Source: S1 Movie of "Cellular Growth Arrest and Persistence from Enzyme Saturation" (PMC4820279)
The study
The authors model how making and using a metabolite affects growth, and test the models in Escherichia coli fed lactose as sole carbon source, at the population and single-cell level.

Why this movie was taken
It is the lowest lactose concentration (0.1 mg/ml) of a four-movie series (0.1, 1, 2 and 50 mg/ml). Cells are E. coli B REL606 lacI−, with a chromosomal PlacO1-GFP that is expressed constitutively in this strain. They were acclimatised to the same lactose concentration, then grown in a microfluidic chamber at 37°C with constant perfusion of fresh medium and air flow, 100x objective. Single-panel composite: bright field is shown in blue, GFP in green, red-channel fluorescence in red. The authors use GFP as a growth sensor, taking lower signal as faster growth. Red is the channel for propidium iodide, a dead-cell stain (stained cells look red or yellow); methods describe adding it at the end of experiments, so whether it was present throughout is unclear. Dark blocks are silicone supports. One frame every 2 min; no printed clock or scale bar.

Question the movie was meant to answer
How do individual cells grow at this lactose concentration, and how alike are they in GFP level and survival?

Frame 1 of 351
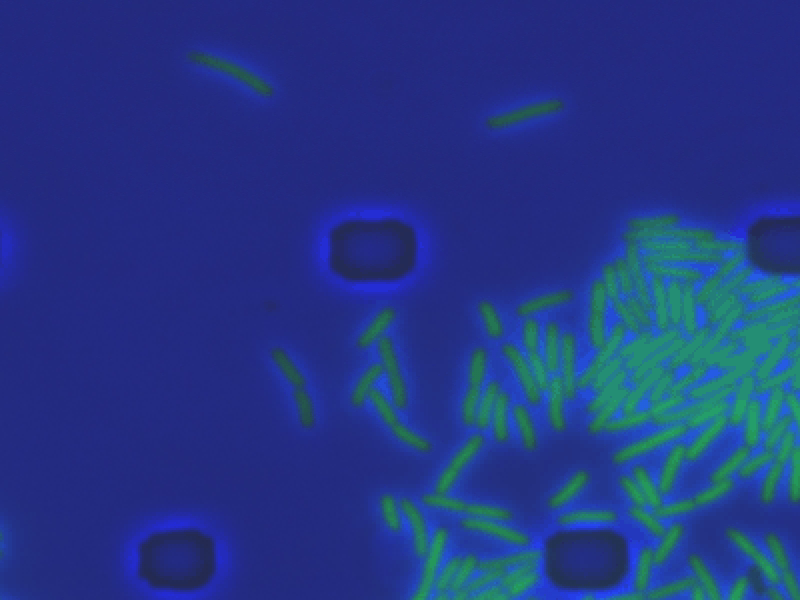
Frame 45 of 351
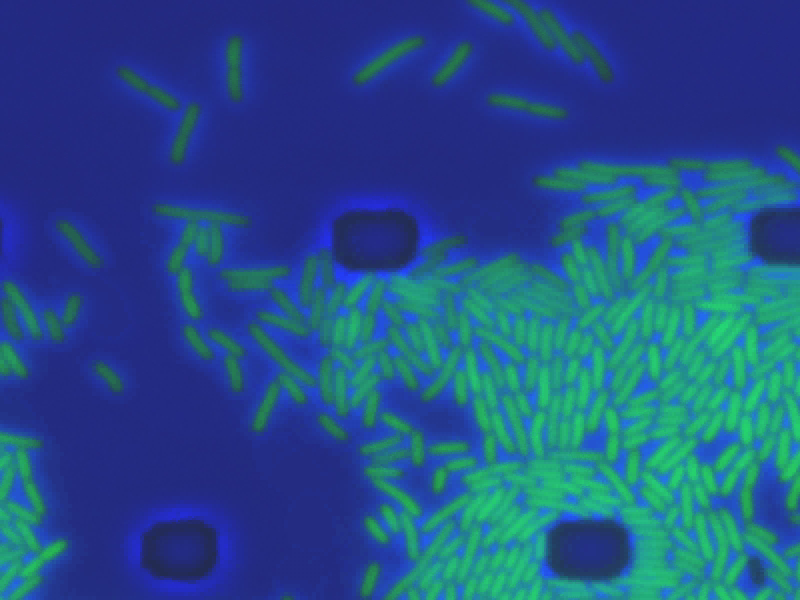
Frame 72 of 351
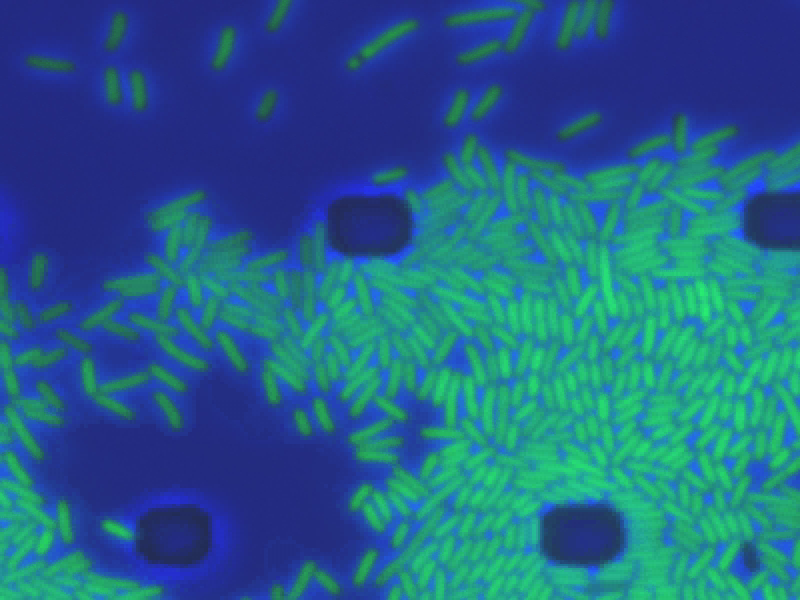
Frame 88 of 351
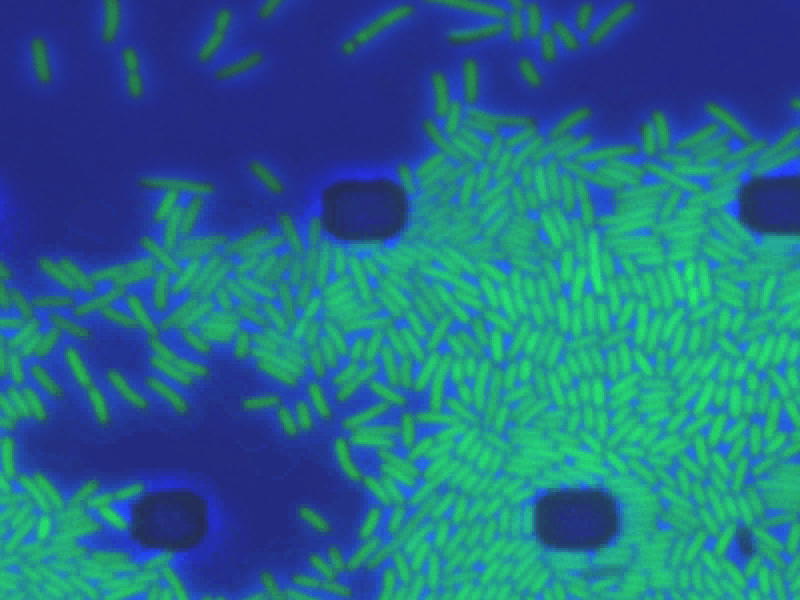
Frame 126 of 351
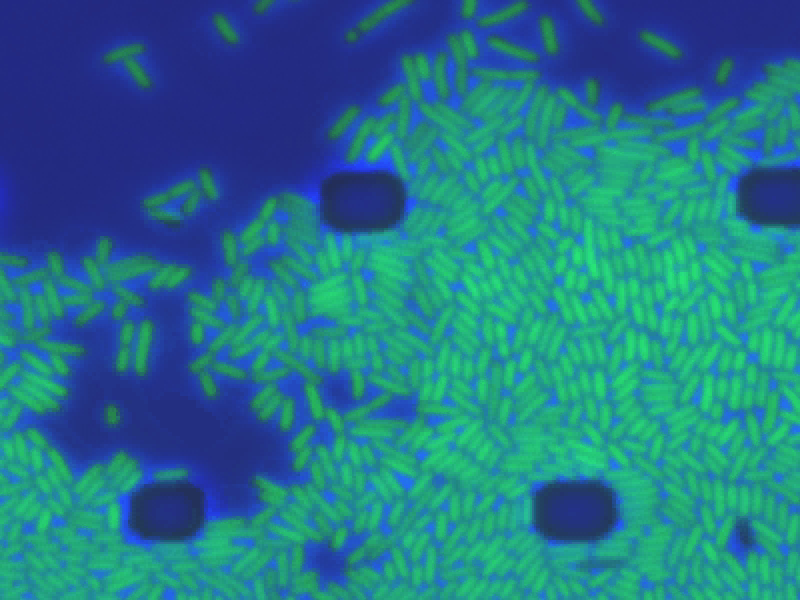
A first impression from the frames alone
Uncrowded cells slow about threefold despite constant perfusion at a fixed lactose concentration. Seen: early isolated rods double in roughly 75 to 100 minutes. A pair born near frame 91 takes nearly three hours, and the trio born around frames 175 to 180 takes about 3.5 to 4 hours, with higher GFP. Constant inflow and prior acclimatisation would predict a steady rate. Inference: upstream or neighbouring cells may deplete lactose or oxygen even in the clearing, secreted products may build up, or repeated imaging may stress cells. If so, the nominal 0.1 mg/ml is not what cells experience late in the movie, and rates compared between concentrations would depend on when they are measured.

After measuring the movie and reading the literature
Perfused bacteria slow, then nearly stop growing
Although fresh medium flowed constantly, bacteria in the lowest-lactose movie slowed from doubling in about 1.6 hours to almost no growth over about 10 hours, with the bottom of the field stopping first; local loss of lactose is the likeliest but untested cause.

What is not tested comes first: nobody measured lactose, oxygen or flow here, and these files hold no high-flow, sparse or low-light control. The slowing is seen; its cause is inferred.

The bacteria were meant to grow steadily on a fixed, low supply of lactose. In this one field they did not. Of 35 uncrowded rods followed by length, 11 of 15 elongated at 0.30 per hour or more before 3 hours, 2 of 20 after it, and 0 of 14 after 4.5 hours; after 8 hours all 5 were at 0.08 or less. The reader's threefold slowing is right for mid-movie and too small for the end. Cells became shorter and isolated ones greener.

The lawn slows as well, from 0.35 per hour to zero by frame 217. Near frames 81 to 120 all six bands from top to bottom are in order, 0.27 down to 0.00. From frame 121 the bottom-right lawn nearly keeps its cell pattern for seven hours, while the top still moves. Some measurements cut against a clean story: a weaker gradient already exists in frames 1 to 60, a few early free rods are slow, and within crowding bands the time trend weakens (p=0.08 and 0.03).

The most likely cause, at about 0.6, is that the lawn removes lactose faster than perfusion replaces it. In support, cells at 2 mg/ml with the same frame interval mostly keep 0.2 to 0.3 per hour for 6 to 7 hours, and free rods slow, which jamming cannot explain. Dim, long newcomers whose likely descendants stop are one lineage at best. Against it, the 50 mg/ml movie also stops, without the gradient. Oxygen shortage, waste products and light stress remain open. Of three other movies, one slows to a stop, one does not, and one cannot decide.

The paper reports uniform fluorescence, 'and therefore' growth rates, at 0.1 mg/ml. Fig 3C is an end-point image, and the plotted growth rates come from early microplate cultures, so they are unaffected. Isolated rods support GFP as a growth sensor (rho -0.74), but one arrested lawn region dims without growing, so an evenly green lawn need not be growing evenly.

Nearest opened work is PMC13059767, where bacteria in slow flow deplete nutrient and grow along a gradient. What is left as new is a caution about this movie: compare concentrations early, or vary the flow at equal light dose.

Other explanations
Oxygen shortage (about 0.15): predicts the same order; S4 also stops. Against: S3 lawn keeps about 0.2/h under the same stated air flow, though its surroundings are unseen.
Light stress (about 0.10): S4 slows field-wide, and per-movie exposure is not given. Against: position dependence in the same frames, and a rod steady at 0.43/h for 76 min early. Same frame does not prove same dose, since cells move and the light profile is unknown.
Secreted products (about 0.08): same order expected; against, S3 continues. Not separable here.
Unrepresentative survivors or tracking error (about 0.05): slow cells stay and are tracked longer. Against: 0 of 14 late tracks exceed 0.21, and the bottom lawn is visibly frozen.
Jamming (about 0.02 for free rods): real option for the lawn; free rods slow too.

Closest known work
Nearest, opened: PMC13059767, bacteria in flow deplete scarce nutrient and make a start-to-end growth gradient. Same phenomenon; other species, nutrient and device, and flow was varied there.
PMC6624017 (opened): yeast monolayers fed from one side; far cells stop. It describes Hornung 2018, bacterial colonies on a scarce carbon source growing unevenly (not opened).
PMC5938360 (opened): E. coli in dead-end channels, nutrient shielding and mechanical arrest; the latter supports the jamming rival.
PMC5481542 (found, not opened): models solute limits in picolitre reactors.
Left as new: only that this published lactose movie is not in steady growth, and what that means for its reading. No reanalysis was found in one search.

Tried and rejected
First segmentation gave only four tracks of 12 or more frames and was replaced; one rerun returned nothing. Drift by phase correlation was unreliable. Crowding alone as the cause is disfavoured, not excluded. One cause for all movies was dropped because S3 does not follow S1 and S4 lacks the gradient. The claim that the gradient arose wholly within the movie was dropped: it is already weakly present in frames 1-60. Newcomers are kept only as weak support. A search on phototoxicity in this device found nothing relevant.

